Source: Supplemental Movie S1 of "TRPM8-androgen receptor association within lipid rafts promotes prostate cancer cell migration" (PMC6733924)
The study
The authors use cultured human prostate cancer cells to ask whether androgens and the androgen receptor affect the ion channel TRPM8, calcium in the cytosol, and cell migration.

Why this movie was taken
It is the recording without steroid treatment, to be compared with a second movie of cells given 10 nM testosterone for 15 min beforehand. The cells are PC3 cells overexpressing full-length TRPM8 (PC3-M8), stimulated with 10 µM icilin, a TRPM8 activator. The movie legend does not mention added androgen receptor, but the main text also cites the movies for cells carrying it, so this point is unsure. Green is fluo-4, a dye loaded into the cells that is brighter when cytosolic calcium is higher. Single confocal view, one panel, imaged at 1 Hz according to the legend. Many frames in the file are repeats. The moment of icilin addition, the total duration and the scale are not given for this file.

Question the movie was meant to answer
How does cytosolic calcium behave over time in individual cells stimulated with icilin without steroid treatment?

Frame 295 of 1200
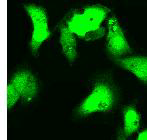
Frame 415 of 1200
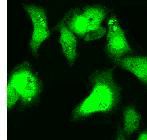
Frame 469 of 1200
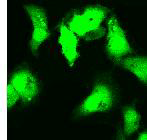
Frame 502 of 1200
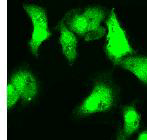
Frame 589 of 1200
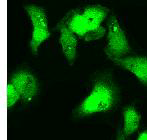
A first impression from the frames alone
The elongated cell behaves as a follower of the cluster, with all-or-partial responses. Seen: after the cluster's second to sixth jumps (near frames 241, 415, 583, 773 and 1031) the elongated cell rises each time, about 10 to 20 frames later, starting in the half that touches the cluster. The rise is full after jumps 3, 4 and 6 (frames 445, 616, 1061) and partial after 2 and 5 (frames 274, 821). It usually has no strong ramp of its own beforehand, unlike the self-paced cells. Established: calcium or IP3 can pass through gap junctions, and released ATP can excite neighbours. Inference: the cluster triggers a neighbour that is excitable but rarely fires alone. Similar intrinsic periods remain possible.

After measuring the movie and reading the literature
One cancer cell's calcium pulses trail its neighbour's
After a cooling-type drug switched on the channel TRPM8, one prostate cancer cell raised its calcium about 12 to 18 seconds after four of five later pulses in the neighbour it appears to touch, three times fully and once only partly, but whether the neighbour caused this was not tested.

No experiment in these data tests cause: there is no gap-junction block, ATP removal or ablation of the leader. What follows is timing in one pair, with partial support from others.

After icilin most cells make one large calcium rise and then slow repeated rises at their own times. The elongated cell followed 4 of 5 later jumps of the cell it adjoins, by 14, 18, 14 and 12 frames; one frame is about one second by the scale bar of Fig. 2A. It copied the leader's uneven intervals (174, 184, 258 against 170, 188, 260) and the reverse order never occurred. Three responses were full. The one after jump 5 was partial, strongest near the leader, and faded while the leader was still bright, so it is not glare.

The first reading needs three corrections. Jump 2 had no locked response. The 'two-part cluster' is one cell in the authors' figure. The contact end led clearly only in jumps 3 to 5, barely in jump 6, and it also led slightly in the first drug response, so it may be a fixed starting site.

The statistics favour a link without proving it. Intervals drawn from other cells reproduce the match 3 times in 10,000, about 0.02 after allowing for 56 ordered pairs; a time shift gives 0.014. The pair was chosen after looking.

Other pairs divide. In this movie 2 of 4 adjoining pairs follow: this one and a lower-left pair (2 of 2, one weak). A dim cell beside the same leader never responded, and the right-hand cell did not follow the triangular one. In printed traces 2 of 4 look locked, both in Fig. S2B; Fig. 1B is mixed and Fig. 1A is not locked. Contact is also not the only setting for short lags: the separated centre cell followed the triangular cell 2 of 3 times, four cells jumped near frame 1040, and non-touching pairs gave 17 near-coincidences in 162 against about 10 expected. The follower shows weak activity of its own. Movie S2 cannot test the idea.

I put real coupling in this pair at about 65%. The carrier is unknown, and reports on PC-3 gap junctions conflict. The source plots both traces but the retrieved passages do not remark on the lag. The nearest work opened is a model of a sensitive cell pacing a less sensitive neighbour. What remains new is one measured example in TRPM8-driven prostate cancer cells, and a caution that adjoining cells may not be independent samples.

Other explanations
1. Independent oscillators with similar periods, about 20%. For: several cells run at 170-300 frames, periods lengthen together, jump 2 not followed, Fig. 1A pair not locked. Against: uneven intervals copied, renewal p=0.0003 (about 0.02 corrected), flat mean before onset, lower-left pair 2 of 2.
2. Shared extracellular cue (ATP, local drug exchange), about 13%. For: near frames 1031-1051 four cells jump (triangular 1031, leader 1035, elongated 1047, centre 1051); centre follows triangular 2 of 3; non-touching coincidences 17 against about 10; an injury wave in PC3 layers is on record. Against: adjoining dim cell silent, most other jumps not shared. The dim cell may be unfit, so not decisive.
3. Optical spill-over, about 2% for jumps 3-6: lag, fall while leader is bright, and cell-free control exclude it. It may explain part of lower-left event 413/423.
If coupled, gap junction versus local paracrine signal is not separable here; PC-3 coupling reports conflict.

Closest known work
Nearest: PMC5226819 (opened, passages), a model in which gap junctions let a sensitive initiator cell impose its calcium rhythm on a less sensitive neighbour; it cites connected-hepatocyte work. Same leader-follower logic; differs in being a model of agonist-evoked signals, not TRPM8 or PC3. What is left as new: one measured example of such following in icilin-driven PC3-TRPM8 cells.
PMC6733924 (source, opened): same cells and traces; relation not analysed.
PMC2857883 (opened, passages): injury-evoked calcium waves in A549 and PC3 layers; gap-junction independence and ATP dependence tested in A549. Single wave, no oscillator following.
PMC4484482 (opened, passages): calcein passes between PC-3 cells; no calcium.
PMC11658540 (opened, passages): absent to low dye coupling in PC-3; contradicts the former.
PMC4873241 (not opened; search result only): histamine oscillations depend on endothelial cell arrangement.
No paper on leader-follower icilin/TRPM8 oscillations found in seven searches; not exhaustive.

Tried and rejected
Glare from the leader (rejected for jumps 3-6). Partial response after jump 2 (rejected: slow, not locked). Cluster as two cells (Fig. 2A labels one). Repeated frames distorting lags (none among kept frames). Movie S2 as replicate (no oscillations). Saturation as the sole cause of contact-end-first order (order holds below the ceiling in jumps 3-5 at low thresholds, lost at x1.5 in jump 3, weak in jump 6). A rule that touching cells always follow (rejected: 2 of 4 adjoining pairs in the movie, 2 of 4 printed).

